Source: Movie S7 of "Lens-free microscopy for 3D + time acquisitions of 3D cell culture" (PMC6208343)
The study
The authors built a lens-free holographic microscope that works inside the incubator. It records holograms from many angles at three wavelengths and computes a 3D volume, without labels. They use it to follow 3D cultures for days.

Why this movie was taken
It is a small region cropped from the second experiment, a culture of RWPE-1 cells (non-cancerous human prostate epithelial line, immortalised with papillomavirus). Cells were seeded on the surface of a Matrigel drop containing 10 µm beads, in medium with EGF and 2% serum; no other treatment is stated. It is a single panel, apparently an xy projection of the reconstructed volume. Colours are not stains: they code depth, from blue (highest) to red (deepest). Beads and cells are both imaged without specific labelling, so a small spot may be either. Depth is much less well resolved than xy. The printed clock runs from 0 to 119 h over 120 frames, about 1 h apart. Scale bar 50 µm.

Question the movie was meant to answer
How do the cells and cell clusters in this region move and arrange themselves over about five days?

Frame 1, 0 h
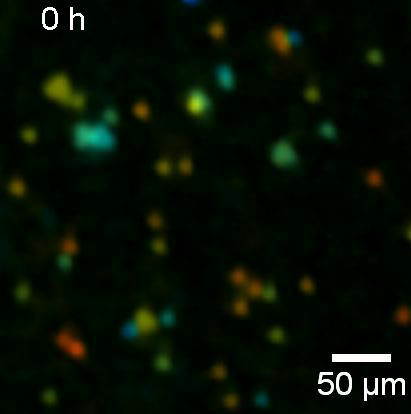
RWPE-1 cells, an immortalised but non-cancerous prostate epithelial line, have been seeded onto a Matrigel drop, a laminin- and collagen IV-rich gel that mimics basement membrane. In other work, these cells grip such matrix through integrins, join neighbours through E-cadherin, and over days divide and organise into rounded, acinus-like clusters that may polarise and hollow. EGF in the medium favours survival, division and motility. The gel is deformable, so cells that pull on it could displace the embedded 10 µm beads and one another. The movie asks whether clusters here arise by division in place, by cells migrating and merging, or by both.

At the start the culture is dispersed: most objects are separate, compact spots roughly 10–15 µm across, the size of a rounded single cell or a bead, so one frame cannot tell them apart. A few bodies about 25–35 µm across or elongated are more probably cell doublets or small aggregates, perhaps carried over from seeding. No object shows a resolvable protrusion, and no network or large cluster exists yet. The objects span several depths, so some that touch in projection, such as the close pair and trio in the close-up, may lie at different heights rather than adhere to each other.

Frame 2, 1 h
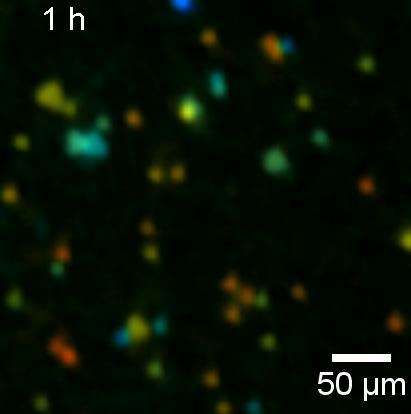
The cells have not yet begun to migrate measurably relative to one another. Every object, single spot or larger body, shifted by nearly the same 9 µm in the same direction, and the spacings within the close pairs and the small group of four are preserved. Cells crawling independently would scatter in direction and speed, and cells pulling on the gel would draw neighbours and beads inward locally. A shift shared across all depths instead points to movement of the whole Matrigel drop or the stage, perhaps as the culture settles in the incubator, so it should not be counted as cell motility.

Against this shared drift, the larger bodies keep their sizes and their two-lobed or elongated outlines, with no clear division, merging or spreading. The cells are probably still forming their first integrin contacts with the matrix, but that is below what this image can resolve. Without individual movement, beads and single cells remain indistinguishable.

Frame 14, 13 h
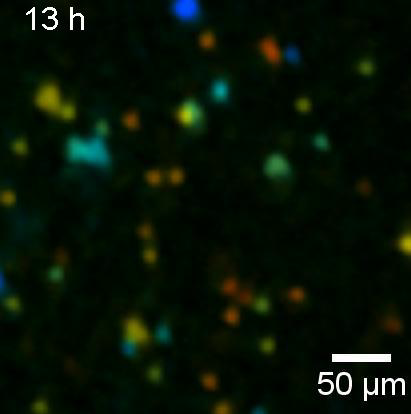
Most cells still appear to be carried by their substrate rather than crawling. Objects at similar depth move together, but the layers slide past each other: the deepest shift about 3 µm, while the shallowest shift 8–11 µm in a different direction. The Matrigel is probably shearing or tilting slowly as it settles, although a tilt in the reconstruction would look similar. Independent migration would not sort by depth like this.

This sliding separates a touching pair from about 13 to 17 µm and swings a shallow object around a deeper neighbour, so these were overlaps in projection, not adhesions breaking or daughters parting. Same-depth pairs keep their spacing. A further very shallow body comes into view at the region's edge from about 9 h, probably carried in by the same drift. Many objects also read deeper, and the deepest fade gradually, including an elongated body. They may be sinking out of the reconstructed depth range; death cannot be excluded.

The one plausible cell-driven change is in the large two-lobed aggregate, whose waist looks slightly sharper, perhaps from cells adjusting their contacts. No division or merging is clear.

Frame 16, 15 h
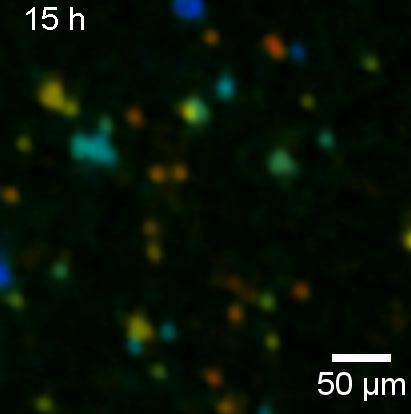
The cells are still being carried with the gel or stage rather than migrating. Nearly all objects shift the same way by about 4–6 µm, the shallow ones only 1–2 µm further than the deep ones, so the shear between layers is small over this interval. The same-depth pair beside the large aggregate keeps its spacing of about 19 µm. A brief bridge between its members came from blur that smeared every object, not from cell contact or fusion.

The two-lobed aggregate remains one body with its small neighbour alongside, and its waist is no longer clearly sharper. That earlier hint of contact remodelling is therefore probably within image variation. Cadherin adhesion could be holding its cells together, but this movie cannot show it.

The deepest objects continue to fade, including two of the deep group and several isolated spots, while slightly shallower neighbours persist. That selectivity favours loss from the reconstructed depth range, though death remains possible. No division or merging is visible.

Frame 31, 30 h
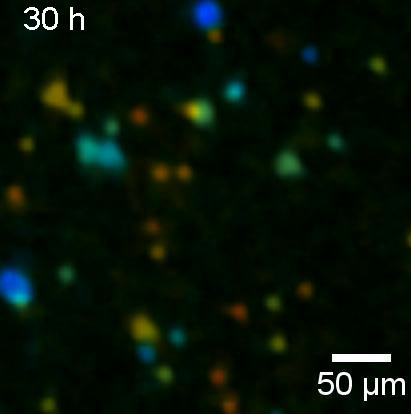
The substrate carries most of the culture along, with little sign of independent migration. Over 15 h, deep objects shift about 2–4 µm, intermediate ones roughly 5–9 µm and shallow ones 10 µm or more, so the depth-dependent shear has resumed. The two large, shallowest bodies move furthest, about 16 µm where this can be measured. That outpaces the small shallow spots, so they may be multicellular clusters beginning to crawl, but they may simply ride the fastest layer. Each now overlaps a much deeper spot, which is not evidence of merging.

The aggregate's waist has sharpened steadily since about 22 h, so my earlier dismissal of it as image variation now looks too firm. However, the lobes read at different depths and the shallower one has moved slightly further, so shear could separate them without any contact remodelling or division.

The deep elongated body has almost vanished while close spots at slightly lesser depth persist, again favouring loss from the imaged range over death. No clear division is visible.

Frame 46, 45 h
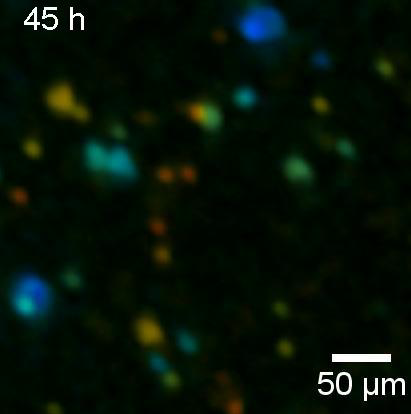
At least one cell cluster has now begun migrating on its own. The shallow body at the upper edge travels about 48 µm, while the small spots nearest it in depth shift only about 10 µm. Its movement is uneven: it advances about 30 µm by 34 h, uncovering the deep spot it had overlapped, falls back about 12 µm by 37 h so that it partly covers the spot again, holds until 40 h, then moves on and leaves the spot behind. Passive shear would not produce advance and retreat like this. Cycles of integrin attachment and actomyosin contraction probably drive it, perhaps along the gel surface, where resistance is low. My earlier alternative that it simply rides the fastest layer no longer fits.

This body also widens from about 25 to nearly 40 µm, and the other large shallow body broadens and becomes rounder while shifting about 15 µm. Growth, division or spreading could explain both, but no division is resolved.

Elsewhere, depth-sorted drift continues: deep spots shift about 4 µm, and several fade further. The two-lobed aggregate travels 9–12 µm intact, without clear remodelling.

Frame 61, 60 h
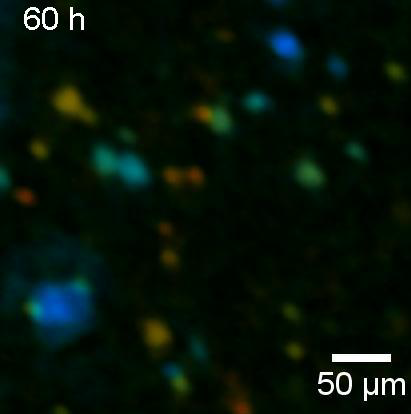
A shallow migrating cluster splits, and one part crosses the culture and joins another cluster, the first convincing evidence that clusters here grow by migration and merging. The upper body elongates until about 50 h, then is two units by 52 h. One stays behind, about 25-30 µm across; the other travels roughly 270 µm in 8 h, at a steady 30-37 µm/h. Its earlier widening may therefore have reflected two cells or groups loosely joined, although a division cannot be excluded.

The traveller passes over deep spots without visibly dragging them, so it probably crawls near the gel surface by actomyosin-driven traction. Its nearly direct path suggests guidance, perhaps by matrix tension or secreted cues, but one encounter could be chance.

By 60 h the two outlines form one body about 50 µm wide, similar in depth, so contact is likely; cadherin adhesion could hold it together. Elsewhere, slow drift continues, and the two-lobed aggregate's lobes separate slightly, as shear would predict.

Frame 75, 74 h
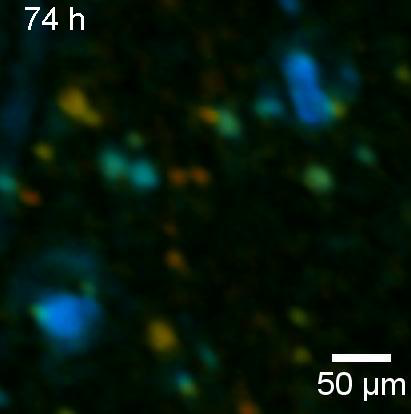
The merger at 60 h proves reversible: two units about 25–30 µm across leave the lower cluster in turn and migrate back to the upper one. The merged body first elongates, then spreads into a four-lobed outline at 64 h, which suggests that several cells are loosening their contacts. The first unit is clear by 65 h and the second by 66 h. They crawl at about 20–45 µm/h, and by 73–74 h all three shallow units form one elongated body about 65 µm long, though contact is inferred from the outlines and similar depth. My earlier reading of that merger as cluster growth was therefore too strong, since adhesion there was transient.

The lower cluster remains large although one unit arrived and two left. Either the traveller divided or residents departed with it; no division is resolved. The return direction weakens the idea that the lower cluster simply attracts cells. Allowing for the drift of the two clusters, both units return within about 10 µm of the outbound route over most of its length. Reciprocal tension through the gel or a trail remodelled by the earlier traveller could guide them, but neither is visible. Deep spots drift only about 4 µm and are not visibly dragged, supporting traction near the surface.

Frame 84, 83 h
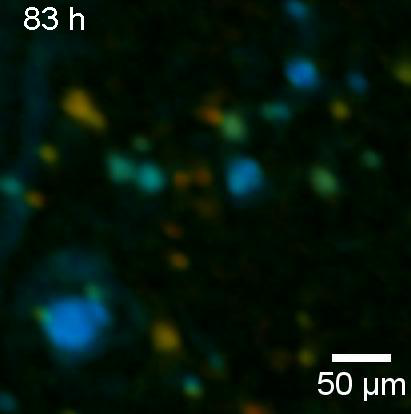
The upper gathering breaks up within about an hour, so its contacts, if they were adhesive, were no more lasting than those at the lower cluster. By 75 h the elongated body has resolved into three units about 20–30 µm across. One stays in place, while the other two move apart in roughly opposite directions, at about 30–35 µm/h at first. One of these leaves the region by 78 h; the other heads back partway toward the lower cluster, slows sharply after 77 h, and from about 80 h shifts only with the surrounding drift.

This divergence shows that the line between the clusters does not capture every cell. Even so, the returning unit re-enters the route used earlier and stops on it, so guidance by a trail remains possible. Contact inhibition of locomotion, in which touching cells repolarise away from each other, could explain the parting, but protrusions are unresolved. The stopped unit has no visible same-depth neighbour, so contact with one probably did not halt it. It looks two-lobed at 77 h but then rounds into one body, so division is not established. The lower cluster stays put, gaining a small side bulge by 82–83 h, possibly from internal rearrangement.

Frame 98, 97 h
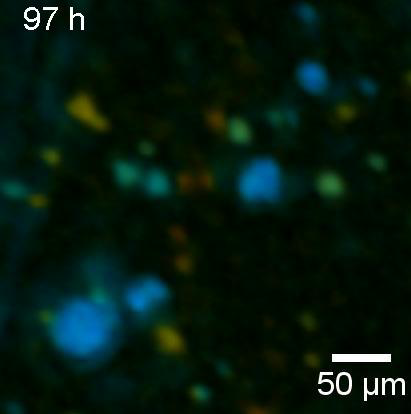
Migration resumes after a long quiet spell, with cells setting out from the lower cluster. Until about 92 h the shallow units barely move beyond the surrounding drift. The cluster then pushes out a lobe at 93 h, and by 94 h a two-lobed body, probably two cells, has detached beside it. This body crawls toward the stopped unit at about 40 µm/h. At 96 h its leading part lies against the stopped unit with a follower just behind, and by 97 h they form one body about 37 µm across, with about twice the stopped unit's previous projected area. Arrival therefore explains the broadening better than growth or spreading, although contact is inferred from the outlines.

The cluster extends again at 95–96 h, and by 97 h a second two-lobed body lies just beside it, separated by a narrow gap. Shedding thus happens twice within about four hours, while the cluster remains large.

Allowing for the clusters' drift, the first pair runs within about 10 µm of the route travelled at 55–71 h. Other epithelial cells leave long-lived, laminin- and fibronectin-containing footprints that steer later movement [PMC8257581], so a durable trail is plausible, but none is visible here. Deep spots drift only about 3–6 µm, again without visible dragging.

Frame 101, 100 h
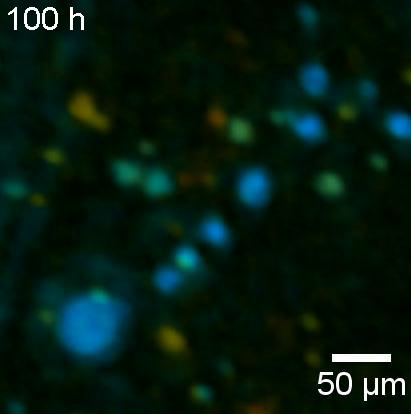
The shallow units now move as a loose file away from the lower cluster and toward the stopped unit. By 98 h the newly shed two-lobed body has become a row of three, the third probably also shed by the cluster, though a division is possible. From 98 to 100 h the trailing unit moves about 15 µm/h, while the leader slows, then jumps about 35 µm and opens a gap. Moving in file could reflect leader-guided crawling or a shared track in the matrix, but this is speculative.

The stopped unit narrows back to about 30 µm at 98 h as a unit appears beyond it, toward the upper one. The joining seen at 97 h was therefore probably brief, with either the arrival or the resident moving on; about 55 µm in one hour would be unusually fast, so an arrival from elsewhere is not excluded. The new unit touches the upper one at 99 h and is separate again by 100 h, consistent with contact inhibition. Another enters from outside at 99 h. The middle unit's depth signal only reflects overlap with a deep spot, and other deep spots stay put.

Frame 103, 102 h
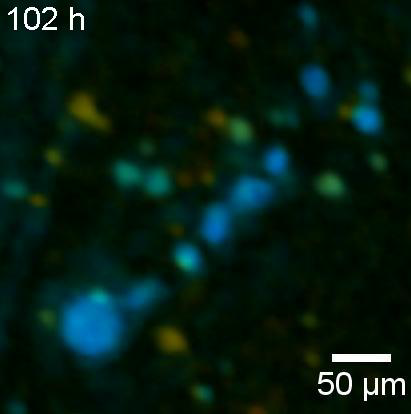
Shallow units converge on the formerly stopped unit from both sides, so they now form a nearly continuous row from the lower cluster. The unit that left the upper one travels about 32 µm toward it in the first hour, then only 7–8 µm in the second, slowing as the gap narrows. This could reflect early contact or weakening traction, but protrusions are unresolved.

Within the file, two units pair up by 101 h while the trailing one lags. By 102 h only one elongated body, about 33 µm long, remains there and the stopped unit has broadened to about 37 µm. Either the leader joined the stopped unit or the pair compacted; fusion and division are not shown. The cluster meanwhile extends a faint, elongated body toward the row, strengthening the idea that it sheds units, though it may retract, as earlier bulges did.

The newcomer moves inward at about 14 µm/h. Deep spots stay put, so converging cells are not visibly contracting the deeper gel.

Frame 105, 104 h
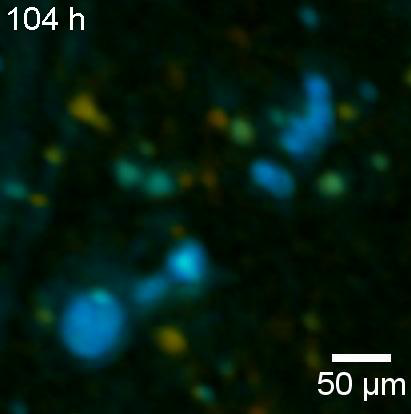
The shallow units briefly spread into a beaded row, then regroup at its two ends. By 103 h eight units about 20–25 µm across, counting the upper unit and the newcomer, string out from the lower cluster. The broad body of 102 h has probably resolved into two, which favours transient joining with the leader over lasting fusion, though division cannot be excluded.

By 104 h the upper unit, the newcomer and the unit between them form a bent body about 75 µm long, the newcomer having sped up to roughly 25 µm/h. Nearer the cluster, one unit has reversed and apparently joined the trailing one. Two middle units probably paired into the 40 µm body, leaving a gap of about 70 µm. Such reversals argue against steady leader-guided migration; short-range contact adhesion and repolarisation fit better.

The cluster's extension is now a separate body that has not retracted, strengthening the case for shedding. Deep spots barely move.

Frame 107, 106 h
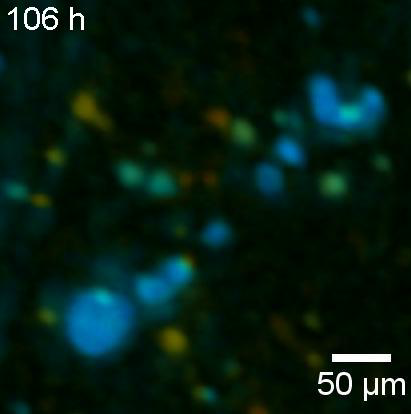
The shallow groups loosen again, adding to the evidence that joining here is brief. The bent upper body loses its lower lobe by 105 h. By 106 h a unit has swung outward about 40 µm, so the body now curves over a deep spot, with its outer end overlapping a small shallow spot; contact with that spot is not shown.

The middle body turns or exchanges a partner at 105 h, then resolves into two units about 20–25 µm across, supporting its reading as a pair, although division cannot be excluded. Nearer the cluster, the joined unit also splits: one part advances about 40 µm within the last hour into the former gap, while the other stays and touches the shed body. That body has become brighter and broader, perhaps by rounding up or moving fully into focus.

Repeated pairing and escape fit weak cadherin contacts opposed by repolarisation and traction. Deep spots shift only about 2 µm, so rearrangement remains superficial.

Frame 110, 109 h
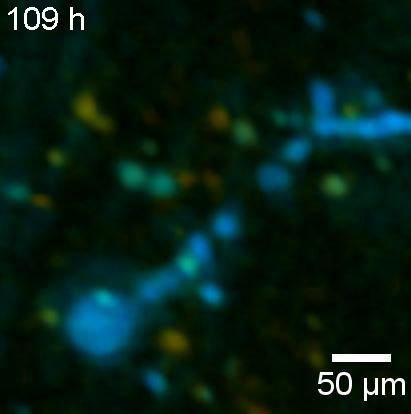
The shallow cells keep exchanging partners, and the file between the clusters reforms without becoming a lasting strand. By 107 h the unit in the gap has advanced about 45 µm and joined the two middle units in a body about 65 µm long. By 108 h it has detached, and it backs off about 17 µm in each hour, while the middle pair stays almost in place. This go-and-return fits weak adhesion followed by repolarisation, as in contact inhibition.

Nearer the cluster, the grouped units loosen into at least four by 108 h, through separation, further shedding or unresolved division. One advances roughly 30 µm, then falls back slightly, and another moves off sideways.

The upper body's outer arm straightens and reaches the region's edge by 108 h, through extension or an arriving unit, leaving uncovered the small spot it overlapped at 106 h; any contact there was brief. A newcomer crawls in below the cluster at 20–30 µm/h. Deep spots barely shift, so traction remains superficial.

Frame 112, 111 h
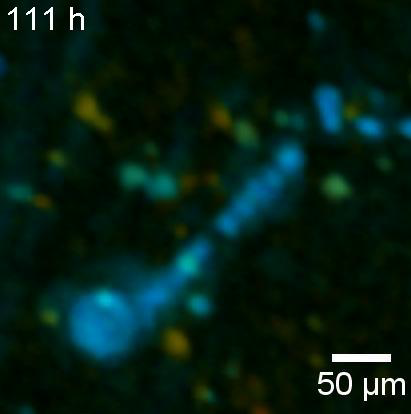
The shallow cells now line up into the most complete strand yet, closing the gap in the file while contacts at its upper end break. By 110 h at least seven units run almost without interruption from the lower cluster to the upper body. By 111 h the outer ones have packed into a straight, beaded row about 90–100 µm long, separated by narrow gaps from the inner file and the upper body. Cadherin contacts or alignment along a strained matrix track could produce this, but neither is visible. The added unit near the upper body may have detached from its bend; division cannot be excluded.

The upper body's long arm breaks by 110 h, then its outer part resolves into two units, so that arm was probably several cells in line, not one stretched cell.

The newcomer reaches the lower cluster's edge by 110 h, about 30 µm away, then is no longer separate. It may have joined, or crawled around to the new lobe at the file's base. Deep spots barely move.

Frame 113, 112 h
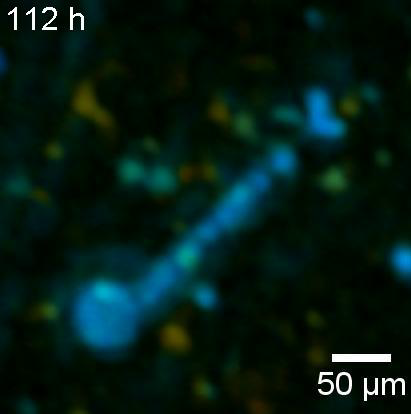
The shallow cells have now joined into a single strand from the lower cluster almost to the upper body, about 180 µm long. The outer row slides toward the inner file and closes the gap between them, and its end unit retreats roughly 10 µm relative to the deep spots, leaving about 20 µm to the upper body. The bead-like units remain discernible in places, so this is probably a chain of individual cells. Cadherin contacts, perhaps with actomyosin tension along the chain or a strained matrix track, could keep it straight. The lower cluster shifts only slightly toward the strand, too little to show pulling.

Contacts at the upper end reverse again. The nearer detached unit returns about 30 µm and joins the upper body, bending it into an L, while the outer one leaves the region. A shallow body appears at the edge about 110 µm away, too far to be that unit at earlier speeds, so it is probably a new arrival. Deep spots share only about 5 µm of drift.

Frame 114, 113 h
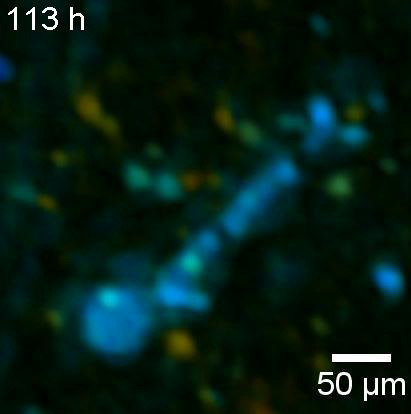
The strand lasts only about an hour as a continuous line before its cells separate again, so its junctions were weak or its members merely abutted. A gap of about 10 µm opens mid-strand and a dimmer one at its base beside the lower cluster, while the outer row, about 75 µm long, stays straight. The pieces separate only slightly, giving little support to my earlier idea of strong tension along the chain, although hourly frames could miss fast recoil.

At the base, the small shallow neighbour moves about 10 µm toward the file and joins its end unit, making a body about 40–45 µm long lying across the strand. Partner exchange therefore continues as the line breaks.

The upper L-shaped body loosens too: its outer arm resolves into a separate unit, and a faint lobe extends toward the strand without clearly reaching it. The newcomer crawls fully into the region at about 20 µm/h. Deep spots share about 7 µm of drift, so they are not visibly dragged individually.

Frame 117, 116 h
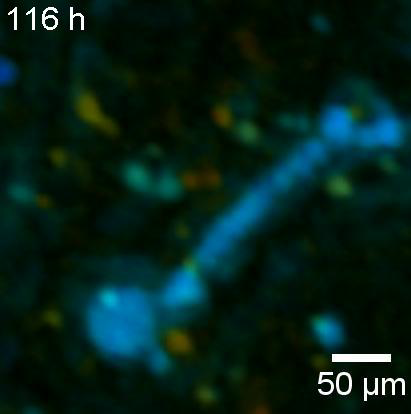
The shallow cells rebuild the broken strand along its former line, and it now meets the upper body. By 114 h an end unit bridges part of the outer gap. By 115 h the mid-strand gap has closed, and at 116 h a straight, beaded file about 140 µm long runs up to the upper body, with only a shallow pinch there and a deeper one at the body at its base. The upper body's lower lobe probably joined the file, while the rest shifted about 17 µm away and rounded up. Reassembly on the same axis suggests that a persistent matrix track or cell alignment outlasts individual contacts, so my 113 h emphasis on weak junctions was incomplete; neither is visible.

The upper body's outer unit moves off about 30 µm by 114 h, then a side arm re-forms, through return or new arrivals. The body at the strand's base compacts as a small bulge appears on the lower cluster, possibly a unit transferred along its edge. The isolated newcomer crawls at 18–28 µm/h, parallel to the strand rather than toward it. Deep spots barely move.

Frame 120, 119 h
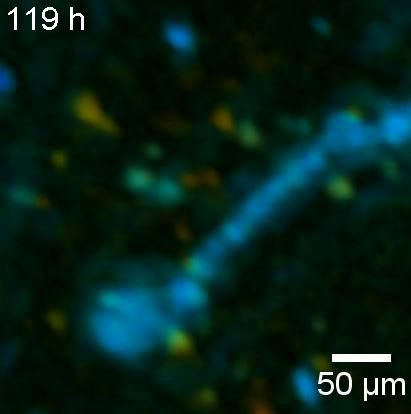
The shallow cells take their line apart and rebuild it once more, ending as an arch from the lower cluster to the region's edge. By 117 h a narrow gap opens mid-strand, and the inner end unit stays with the base body. By 118 h the strand has loosened into about five beads 25–35 µm apart, strong evidence for a chain of individual cells. By 119 h they have closed up on the same axis and meet the upper body. This second reassembly supports a lasting matrix track or alignment with short-lived cadherin contacts, though neither is visible.

The lower cluster's bulge detaches by 117 h, favouring shedding, and probably leaves the region by 119 h. The isolated newcomer crawls away at 20–27 µm/h, then nearly stops, while another enters at roughly 15–20 µm/h. Deep spots hardly move.

Over five days, this region's arrangement comes mainly from superficial migration and reversible joining; division may contribute but was never resolved.

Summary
RWPE-1 cells adhere to Matrigel, probably through integrins, crawl by actomyosin traction and hold neighbours through cadherins. None of these molecules is visible here. At 0 h the culture is dispersed, and small cells cannot be told from beads. For about 30 h most objects only drift, with shallow layers sliding over deep ones. From about 32 h a large shallow body advances, falls back and moves on by itself. It splits at 52 h, and by 60 h one unit travels about 270 µm to the lower cluster; by 74 h two units have come back to the upper one, and that gathering breaks up by 75 h. After a quiet spell, the lower cluster sheds one two-lobed body at 93–94 h, which reaches the unit stopped midway at 96–97 h, and another by 97 h. The shed units move in a loose file, then pair, part and reverse within hours. The first continuous strand forms at 112 h, breaks at 113 h, re-forms and meets the upper body by 116 h, loosens by 118 h and closes again at 119 h. Deep spots mostly drift or fade, so the active rearrangement is superficial.

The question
Cells and small units in this region crawl, mostly at 15–45 µm/h, between two shallow clusters in both directions, join and leave repeatedly, and finally line up as an arch from the lower cluster to the region's edge. The movie answers the question clearly for large shallow movements (45–76 h and 93–97 h) and for the change from scattered bodies to a strand (0, 100, 109, 112–119 h). Overall the answer is partial. Hourly projections leave identities uncertain, divisions unresolved and contacts inferred from touching outlines at similar depth. Beads are not identified, cells enter and leave the crop, and early drift may include gel or reconstruction movement.

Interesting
First, cells reuse one route. Allowing for drift, the crossing at 52–60 h, the returns at 65–71 h and the pair shed at 94 h mostly run within about 10 µm of each other; the strand later forms close to that line, and it breaks and rebuilds on the same axis (112–119 h). A lasting guide, such as deposited or strained matrix, could outlive individual contacts; other epithelial cells leave such footprints [PMC8257581]. The reuse is clear; the guide is a guess. Laminin or collagen imaging, and laser-cutting or locally digesting the gel along the axis, would test it.

Second, the lower cluster broadens from roughly 35 µm at 45 h to 55–60 µm at 100 h, although units leave it, and it keeps widening in the quiet spell when no arrivals are seen. Division inside, unseen arrivals or flattening could explain this. The widening is fairly certain; its cause is open. A nuclear reporter and a division inhibitor would separate these.

Third, between 109 and 119 h the cluster shifts roughly 20 µm, about 2 µm/h against 0.8 µm/h from 85 to 109 h, while deep spots move only 1–5 µm and a shallower spot about 8 µm. The direction is only partly along the strand. The strand may pull it, or it may crawl, ride the shallow drift or gain cells on that side. I am moderately sure of the shift, not of pulling. Severing the strand, inhibiting myosin II and tracking shallow fluorescent beads would test it.

